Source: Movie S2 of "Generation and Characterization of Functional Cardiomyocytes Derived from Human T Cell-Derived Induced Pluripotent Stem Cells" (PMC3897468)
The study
The authors take human iPSCs reprogrammed from peripheral blood T cells with Sendai virus vectors (TiPSCs, lines T05 and T07), which carry rearranged T cell receptor genes. They grow them in suspension as embryoid bodies (EBs) under cardiac differentiation conditions, with Wnt3a for the first 4 days, and examine the resulting cells.

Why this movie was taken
It accompanies the field potential recordings. EBs were plated on fibronectin-coated multi-electrode array (MEA) chips and recorded at 37°C, generally 30–60 days after differentiation began. The movie shows one TiPSC-derived EB on such a chip, in a single greyscale transmitted-light view with no fluorescent marker. The black dots and lines belong to the chip. The line (T05 or T07), the EB's exact age and whether any drug was present are not stated for this movie. No clock or scale bar is printed; frame interval and scale are unknown. Many of the 399 frames are repeats (about 164 distinct).

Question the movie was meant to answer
Does the EB on the chip show any movement, and if so, where and with what timing?

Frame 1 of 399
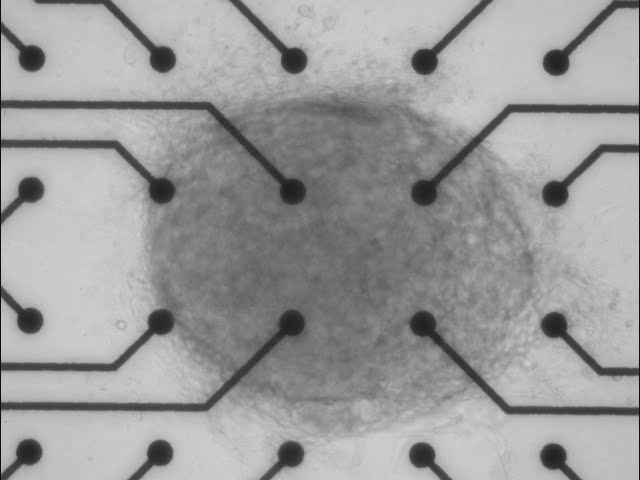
The embryoid body has settled on the fibronectin-coated array and anchored there: a thick, multilayered core that absorbs and scatters light covers four electrodes and reaches others at its edge, and a thin fringe of flatter cells and fibrous material has spread from it onto the chip. The core is thinner and more textured on one flank, where light passes more easily, so cell packing is probably uneven.

If Wnt3a pushed these T cell-derived iPSCs through mesoderm to a cardiac fate, the body should hold cardiomyocytes mixed with non-muscle cells. In other stem cell-derived cardiomyocytes, pacemaker-like cells depolarise spontaneously, gap junctions pass the action potential on, and calcium entry triggers further release from the sarcoplasmic reticulum, so myosin pulls on actin and the sarcomeres shorten. Reuptake and extrusion of calcium then let the tissue relax. Electrodes beneath sense the electrical step; this movie can show only the mechanical one.

The test is whether the tissue shortens and recoils rhythmically, and whether all of it moves together, against electrodes that stay fixed. One still frame cannot say whether the body is resting or mid-contraction, and without a marker its cell types cannot be identified. It does show an intact, adherent tissue, whose anchorage should shape any movement.

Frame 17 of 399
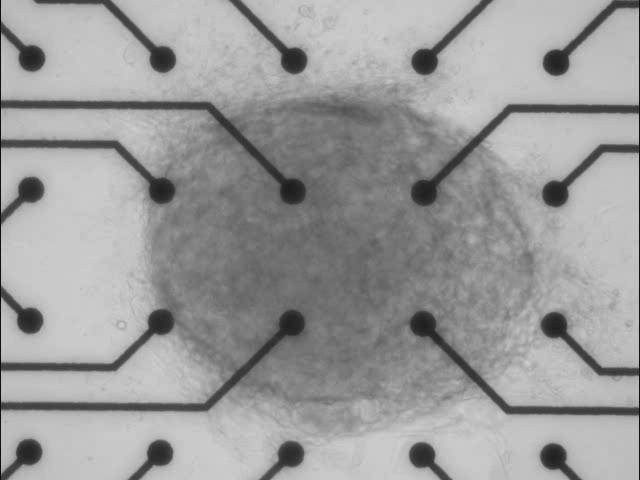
The embryoid body stays mechanically quiet through this stretch. Its rim, the dark fold along one edge and the textured, thinner flank all keep their positions against the fixed electrodes, and the fringe of spread cells is not visibly pulled.

Frame 1 therefore probably caught the tissue at rest, since a twitch caught partway should have gone on shortening or begun to recoil. If cardiomyocytes are present, this would fit diastole: in other cardiomyocytes, cytosolic calcium is then low, troponin-tropomyosin blocks myosin from actin, and pacemaker-like cells may be drifting slowly toward threshold without generating force.

The stillness does not separate a pause between beats from tissue that never beats, or from contraction too small or too deep to show. Repeated frames also leave fewer independent moments here than the count suggests. The interval does give a resting shape against which any later shortening can be judged.

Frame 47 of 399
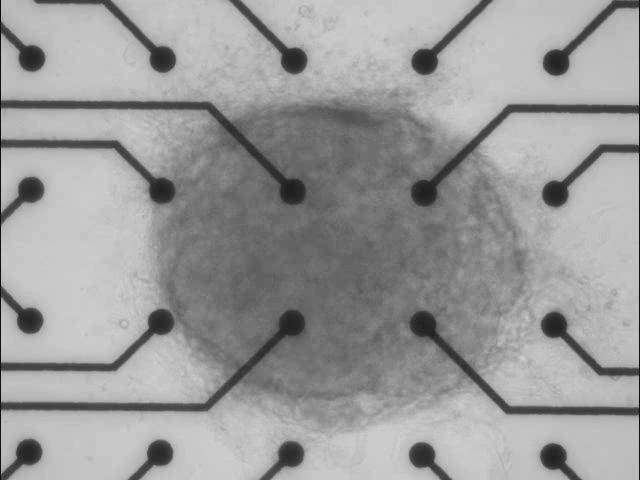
The embryoid body now contracts, the first active movement seen. It holds its resting outline through frame 44, begins to shorten at 45, and by 47 its long axis is about 4% shorter while the electrodes stay put. All sides draw inward, the dark fold shifts toward the centre, and the thinner flank's texture compacts. The core also darkens, probably because tissue that shortens across the chip at nearly constant volume thickens and scatters more light.

Inward movement from every side suggests that force-generating cells are widespread or mechanically well coupled, although a strong patch could drag passive neighbours with it. The spread fringe beside the thinner flank is pulled in too, less with distance, so those cells are tethered to the body and take up its strain, which would store elastic energy for recoil. If these are cardiomyocytes, an action potential has probably spread through gap junctions, and the resulting calcium rise has let myosin pull on actin.

The earlier stillness was therefore a pause, not an inability to move. Recoil and repetition are still needed to distinguish a heartbeat-like twitch from slow retraction or partial detachment.

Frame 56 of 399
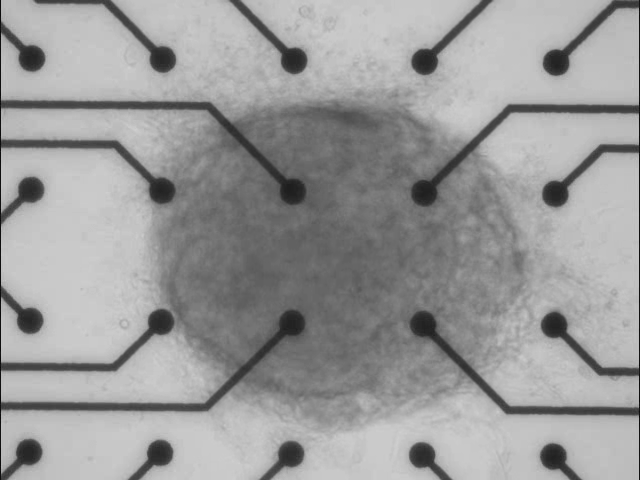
The embryoid body completes its shortening and holds near its peak. It adds roughly a further fifth of the inward movement after frame 47, is most shortened around 52, when its long axis is about 5% and its short axis about 4% below rest, and stays close to that until 56, when the rim shows only the first hint of easing. Force is now roughly balanced by anchorage and internal stiffness. The core is at its darkest, as expected if the tissue is also at its thickest.

Positions inside the core converge too, and not only at the rim, so the dense centre is shortening with the rest. If cardiomyocytes generate this force, calcium is probably still bound to troponin and cross-bridges are still cycling. In other cardiomyocytes, the action potential plateau sustains calcium entry, and tension outlasts the calcium peak because reuptake and cross-bridge detachment take time. Cells activated slightly out of step could also broaden the peak.

With the frame interval unknown, the length of this hold cannot be given in seconds. A hold alone also fits slow retraction or slippage from the chip, so return to the resting outline remains the deciding test.

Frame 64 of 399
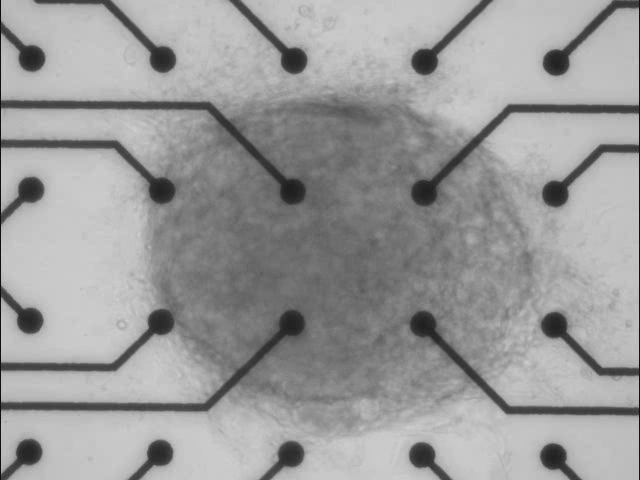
The embryoid body is now relaxing. By frame 58 it has already given back about a quarter of its shortening, by 60 more than half, and by 64 about nine tenths. Its opposite edges move back outward, the thinner flank spreads and its texture opens, and the dark fold shifts outward and softens. The core also lightens, as expected if tissue that thickened during shortening is flattening again.

This recoil argues against slippage or one-way retraction, because tissue that had lost its anchorage should not re-extend. If cardiomyocytes drive it, SERCA and sodium-calcium exchange are probably clearing cytosolic calcium, so troponin-tropomyosin again blocks cross-bridge formation. Elastic energy stored in the matrix, titin and the stretched fringe could then push and pull the body outward.

All sides lengthen over the same few frames, so relaxation is coordinated at this sampling, though passive coupling could carry quiet regions along. One contraction and its recoil make a twitch; a second is needed to show a rhythm.

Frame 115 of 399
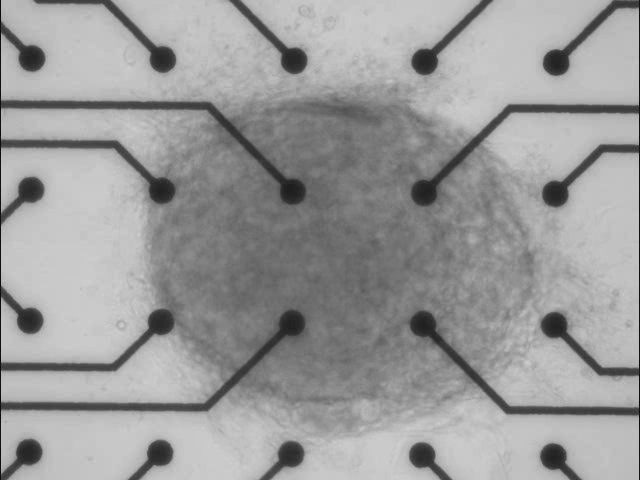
The embryoid body finishes its recoil and returns to mechanical rest. About a tenth of the shortening was left at frame 64; the rim eases outward through the last of it, quickly until about 70 and then very slowly to about 90 to 100, while the core lightens a little further. This small tail probably reflects the last cross-bridges detaching and viscous creep in the tissue and its matrix. In mouse myocardium, microtubules, titin and actin all contribute to such viscous resistance (PMC11358001).

No second twitch occurs up to frame 115. The tissue does not creep inward, which suggests that its anchorage survived the pull and that little active tension remains. If cardiomyocytes drive the movement, this is probably diastole: calcium has been cleared, ion channels have recovered from inactivation, and pacemaker-like cells may be drifting back toward threshold. That electrical recovery would be invisible here.

The pause already lasts more than twice as long as the visible contraction and recoil, as expected of brief twitches separated by long pauses. The rhythm remains untested until another contraction appears.

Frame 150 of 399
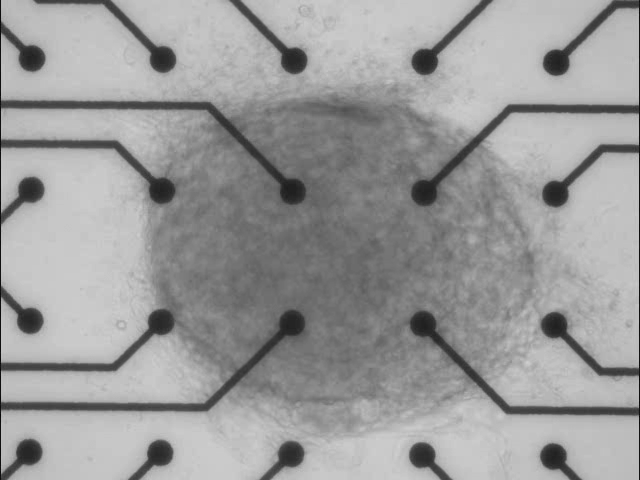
The embryoid body remains at mechanical rest, with no second contraction between frames 115 and 150. Its rim and dark fold hold their places against the electrodes, the core's texture shows no sustained drift, and no part of the body twitches on its own.

The quiet period now runs from about frame 64 to at least 150, more than four times as long as the visible contraction and recoil, which spanned about 20 frames. If the tissue is rhythmic, its cycle is therefore mostly rest. The shorter pause before the first twitch does not contradict this, because recording could have begun partway through it.

If cardiomyocytes are present, a long diastole could reflect slow pacemaker depolarisation, as a small or weak inward current would delay threshold well after calcium has been cleared. A drug effect or irregular firing would look the same here, and a single isolated twitch also remains possible.

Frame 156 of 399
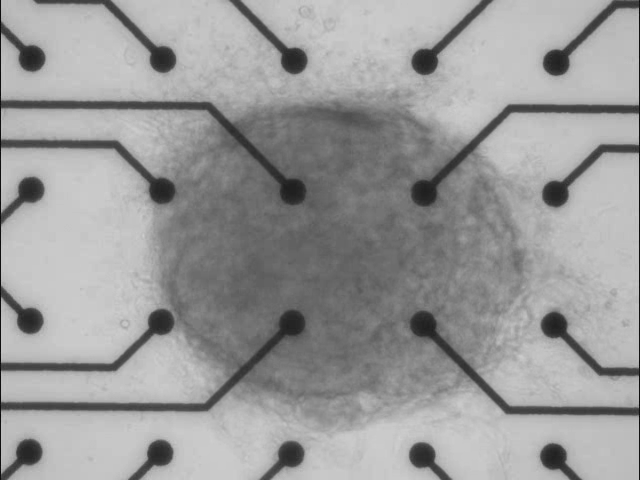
The embryoid body contracts a second time, so the first twitch was not an isolated event. It is at rest to frame 151, is nearly halfway through its shortening at 152, close to complete by 154 and almost still by 156, so force rises quickly and then approaches its peak. As before, all sides draw inward, the dark fold shifts toward the centre, the thinner flank compacts and the core darkens. This repeated pattern suggests the same mechanically linked tissue is recruited each time.

Every side moves within the same step between images, so no travelling wave is resolved. The thinner flank is slightly further along than the denser opposite edge while shortening builds, as it was in the first beat. It could be activated a little earlier, or simply be softer or less loaded. If cardiomyocytes drive this, pacemaker-like cells have probably reached threshold again, and gap junctions have spread the action potential faster than this sampling can follow.

Onsets at frames 45 and 152 lie about 107 frames apart, giving one cycle length. Regularity needs a third beat, and pacing or a drug effect cannot be excluded.

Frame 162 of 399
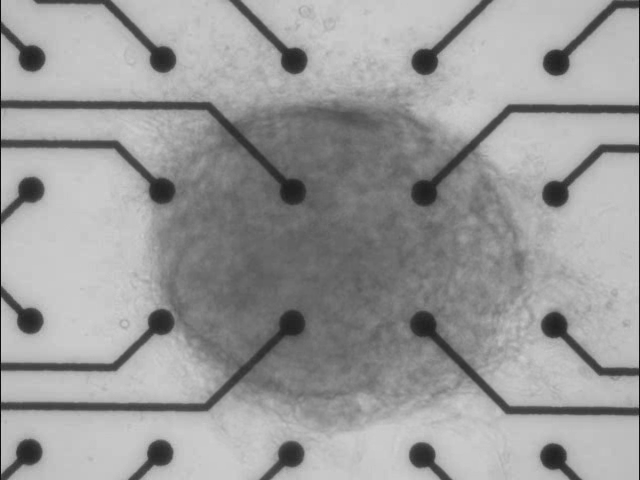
The embryoid body reaches its second peak of shortening around frame 158, holds close to it, and is just starting to ease by 162. The rim has given back only about a tenth of its inward movement there, and the compacted texture and dark fold still look contracted. As in the first beat, shortening is quick and then gives way to a hold, so the sustained phase is probably a property of this tissue's twitch rather than a one-off stall.

If cardiomyocytes generate the force, calcium probably remains high enough to keep cross-bridges cycling while matrix and anchored fringe resist further shortening. A long action potential plateau, slow calcium reuptake into an immature sarcoplasmic reticulum, or slightly staggered activation could each prolong the hold, and movement alone cannot separate them. Slow reuptake is plausible, since cardiomyocytes made from human iPSCs take up calcium more slowly than adult rabbit or mouse cells (PMC4586503). The tissue has stayed near peak for about as long as it did in the first beat.

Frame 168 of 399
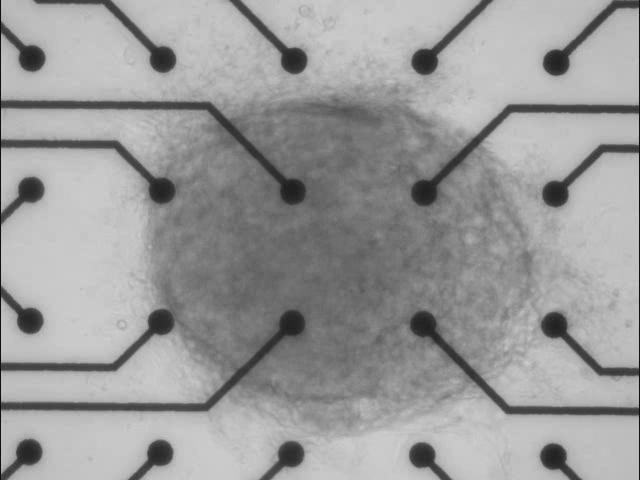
The embryoid body is now relaxing from its second contraction, completing the shorten, hold and recoil sequence of the first. About a third of the shortening is gone by frame 164, nearly two thirds by 166 and more than four fifths by 168, as the thinner flank's compacted texture reopens. The opposite edge also moves out, the dark fold shifts outward and softens, and the core lightens, so relaxation again involves the whole body at this sampling.

Recoil without obvious tearing or slipping at the fringe suggests that the anchorage still works as a spring. If cardiomyocytes drive this, calcium is probably falling through SERCA and sodium-calcium exchange, and the gentle start at the end of the hold could reflect cross-bridges detaching gradually before elastic recoil dominates.

The two twitches last the same time within the sampling, about 12 to 13 frames at half their height, so contraction and relaxation are driven by processes of reproducible duration. Two similar twitches support recurrent beating; they cannot establish regularity or what triggers it.

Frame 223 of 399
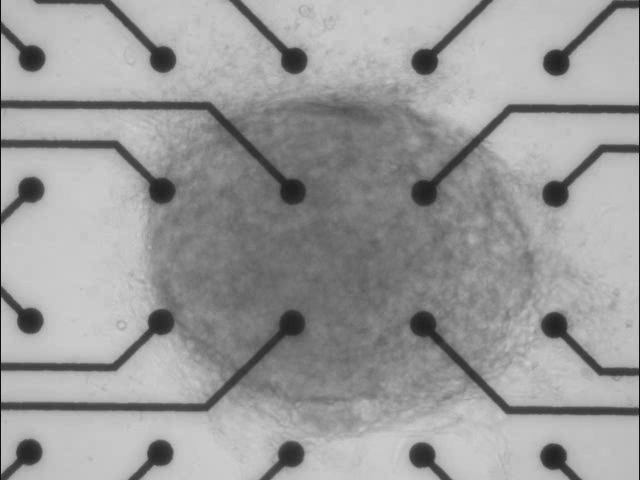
The embryoid body finishes its second recoil and is back at mechanical rest. A little over a tenth of the shortening remained at frame 168; the rim recovers most of that by 177 and the rest very slowly, the same kind of small tail that followed the first beat. The rim, dark fold and core texture then stay nearly still through 223. The body returns close to its resting outline after both beats, so repeated pulling has not visibly loosened its anchorage or left lasting shortening.

No extra twitch, whole or local, appears in this stretch. If cardiomyocytes drive the beats, pacemaker-like cells are probably drifting toward threshold again while cytosolic calcium stays low. Stillness up to 223 is expected if the previous interval of about 107 frames repeats: a regular third beat should begin near frame 259. Contraction well away from that would suggest irregular firing, within the limits set by repeated frames.

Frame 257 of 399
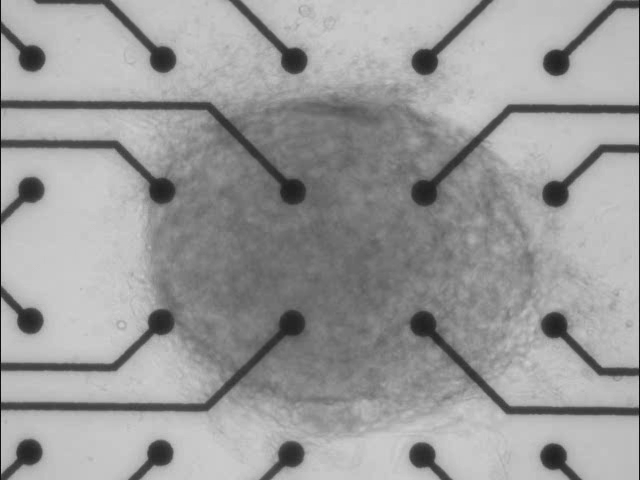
The embryoid body stays in mechanical rest, with no third contraction begun by frame 257. Its rim, dark fold and thinner flank hold their resting positions against the electrodes, the core shows only faint texture flicker with no sustained direction, and no local twitch appears.

This pause, counted from near-complete recoil at about frame 168, already roughly equals the first one, from about 64 to 151. A regular beat would begin near 259 and so is not yet overdue; the stillness does not suggest irregular firing. If cardiomyocytes drive the beats, pacemaker-like cells may now be close to threshold while cytosolic calcium remains too low for force. That approach would be electrical and invisible here, and movement cannot distinguish it from a failed or blocked impulse.

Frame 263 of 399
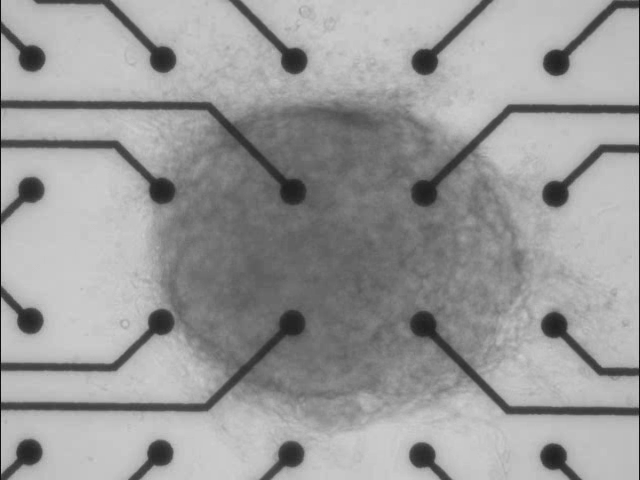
The embryoid body contracts a third time, and it does so when a regular beat was due. It begins at frame 259, where it is already about a quarter to a third of the way in, is mostly shortened by 261, and adds only a little by 263. All sides draw inward, the thinner flank compacts and runs slightly ahead of the denser edge, the dark fold shifts toward the centre and the core darkens, as in both earlier beats.

Onset at 259 puts this cycle at about 107 frames, the same as the first. Two matching intervals favour a steady rhythm over irregular firing, although repeated frames limit precision and external pacing would look the same.

Rhythmic, whole-body twitches make cardiomyocytes the most likely force generators. Pacemaker-like cells probably reach threshold after a similar diastolic drift each time, and gap junctions recruit the tissue faster than these frames resolve. Movement alone cannot show the starting site or the cells' identity.

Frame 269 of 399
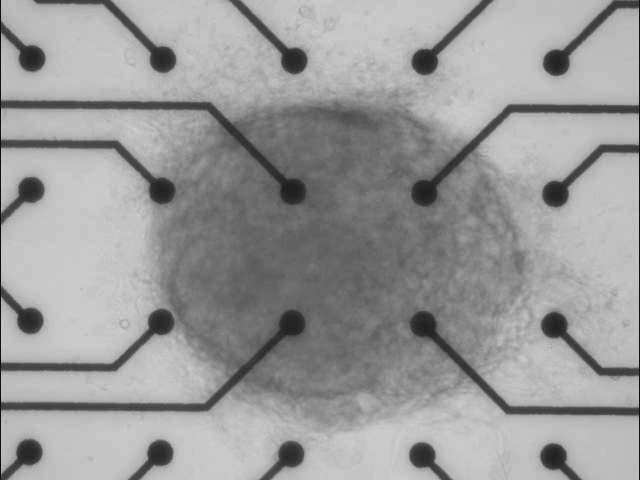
The embryoid body reaches peak shortening for the third time, around frames 265 to 267, and is just beginning to ease by 269. The thinner flank's rim has moved back by only about a tenth of its excursion, while its compacted texture and the dark fold still look contracted. Shortening was nearly complete by 263, and through the hold active force is roughly balanced by the stretched anchorage and the tissue's own stiffness.

All three beats show quick shortening followed by a hold of about eight frames and the same peak extent, which makes the sustained phase a reproducible feature of this tissue's twitch. If cardiomyocytes generate the force, a similar calcium rise and slow decline probably recurs each time, keeping cross-bridges cycling after shortening has stopped. Movement cannot tell whether a long action potential or slow calcium clearance sets that duration.

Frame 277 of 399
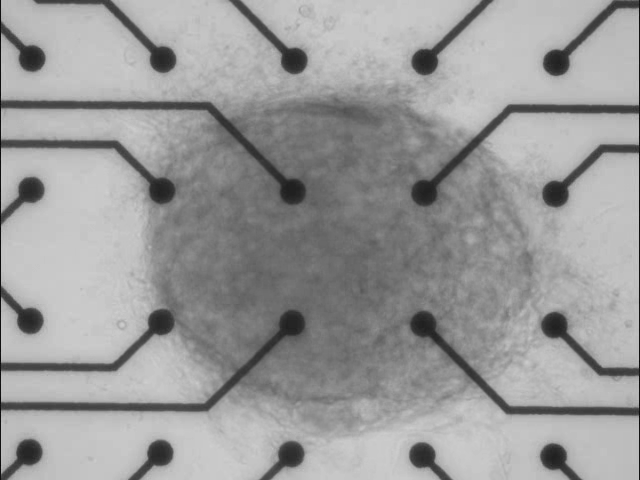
The embryoid body is now relaxing from its third contraction, completing another shorten, hold and recoil cycle. By frame 271 it has given back about a quarter of its shortening, by 273 more than half, by 275 about four fifths, with only about a tenth left at 277. The thinner flank's texture reopens, the opposite edge moves out, the dark fold shifts outward and the core lightens, so the whole body re-extends together at this sampling.

The twitch again lasts about 12 frames at half its height, like the first two. Recoil is more gradual than shortening, taking about eight frames against about four. If cardiomyocytes drive this, an action potential probably switches calcium release on abruptly, whereas relaxation must wait for SERCA and sodium-calcium exchange to lower calcium and for cross-bridges to detach. Stretched matrix and anchorage would then restore length.

A steady rhythm would bring the next contraction near frame 366, giving a further test of regularity.

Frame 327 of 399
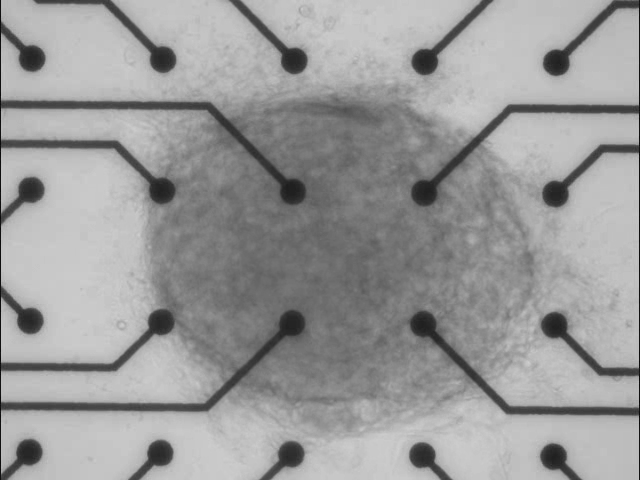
The embryoid body finishes its third recoil and settles into mechanical rest again. The thinner flank's rim moves out only slightly past its frame 277 position and the dark fold softens a little, mostly by frame 285, with a faint further drift to about 300. Both then hold still through 327, and the core shows no sustained movement. The same small tail followed both earlier beats, and probably reflects the last cross-bridges detaching plus viscous creep of matrix and anchored cells back to their resting length.

No extra twitch, whole or local, appears in this stretch, which argues against early or paired beats, though movement too deep or weak to show could escape notice.

If cardiomyocytes drive the rhythm, calcium is probably back at its diastolic level while pacemaker-like cells drift toward threshold. Stillness at 327 is expected, because the fourth beat of a steady rhythm is still about 39 frames away.

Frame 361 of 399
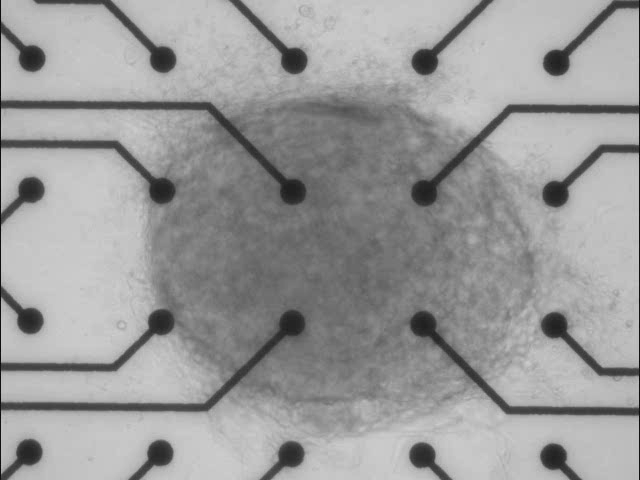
The embryoid body stays at mechanical rest from frame 327 to 361, with no fourth contraction begun. The thinner flank's rim, its open texture and the dark fold hold their resting positions against the electrodes, and the core shows only flicker with no sustained direction.

This is the third full pause, and like the other two it contains no detectable early beat, whole or local, as expected if one dominant trigger sets the rhythm. If cardiomyocytes drive it, diastolic calcium is probably still too low for cross-bridges to form, while pacemaker-like cells near the end of their slow depolarisation. External pacing would also give such clean pauses.

A regular fourth beat is due near frame 366, so this stillness is consistent with the rhythm but does not test it.

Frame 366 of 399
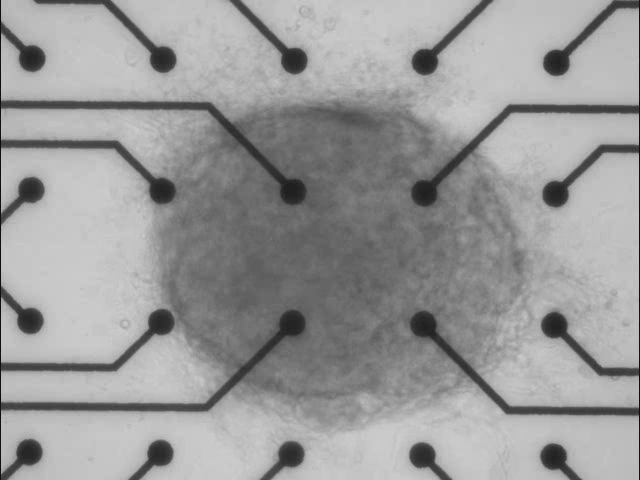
The embryoid body contracts a fourth time, so its pacing has held through three cycles. It is still at rest at frame 361, is about a third of the way into its shortening at 362, mostly shortened by 364 and changes only a little by 366. All sides draw inward together, the dark fold shifts toward the centre, and the thinner flank compacts slightly ahead of the denser edge, so the same mechanically coupled tissue is recruited again.

Onset at 362 makes this cycle about 103 frames, some four frames shorter than the two before it. That is about two image steps, so it may be a small real change in rhythm. Embryoid bodies made from human iPSCs and beating spontaneously on electrode arrays varied by about 3% from beat to beat in other work (PMC6773847), similar to the spread here.

If cardiomyocytes drive this, their pacemaker-like cells are probably reaching threshold after nearly constant diastolic drift, with small variation expected from fluctuating channel opening and calcium cycling. Gap junctions would then trigger calcium release across the body almost together. Three intervals are too few to separate this intrinsic rhythm from external pacing.

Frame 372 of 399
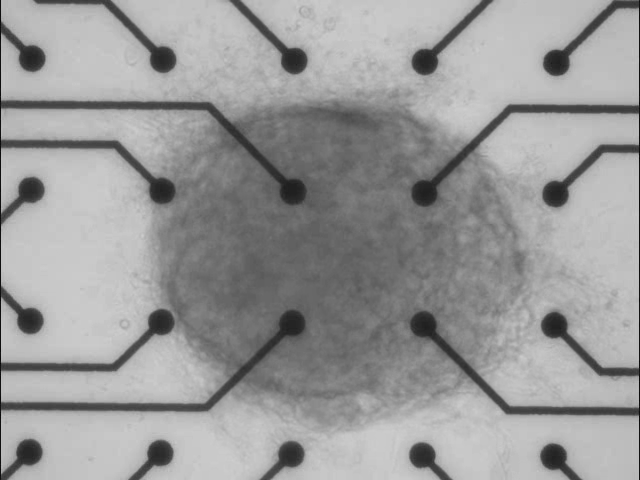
The embryoid body is most shortened around frames 368 to 370 and by 372 has only begun to ease, the rim having given back about a tenth of its inward movement. The compacted texture and dark fold still look contracted, so active force remains close to balancing anchorage and tissue stiffness.

No second step of shortening is added during this hold, nor was one seen in the earlier beats. If cardiomyocytes drive the beat, that is expected: in other cardiomyocytes, sodium channels stay inactivated through the long action potential, so the cell is refractory for much of the twitch and beats do not fuse. Calcium is probably still high enough to keep cross-bridges cycling.

The first easing comes about 10 frames after onset, as in the earlier beats, so the switch from force to relaxation keeps the same timing. A similar twitch would lengthen clearly within the next few frames.

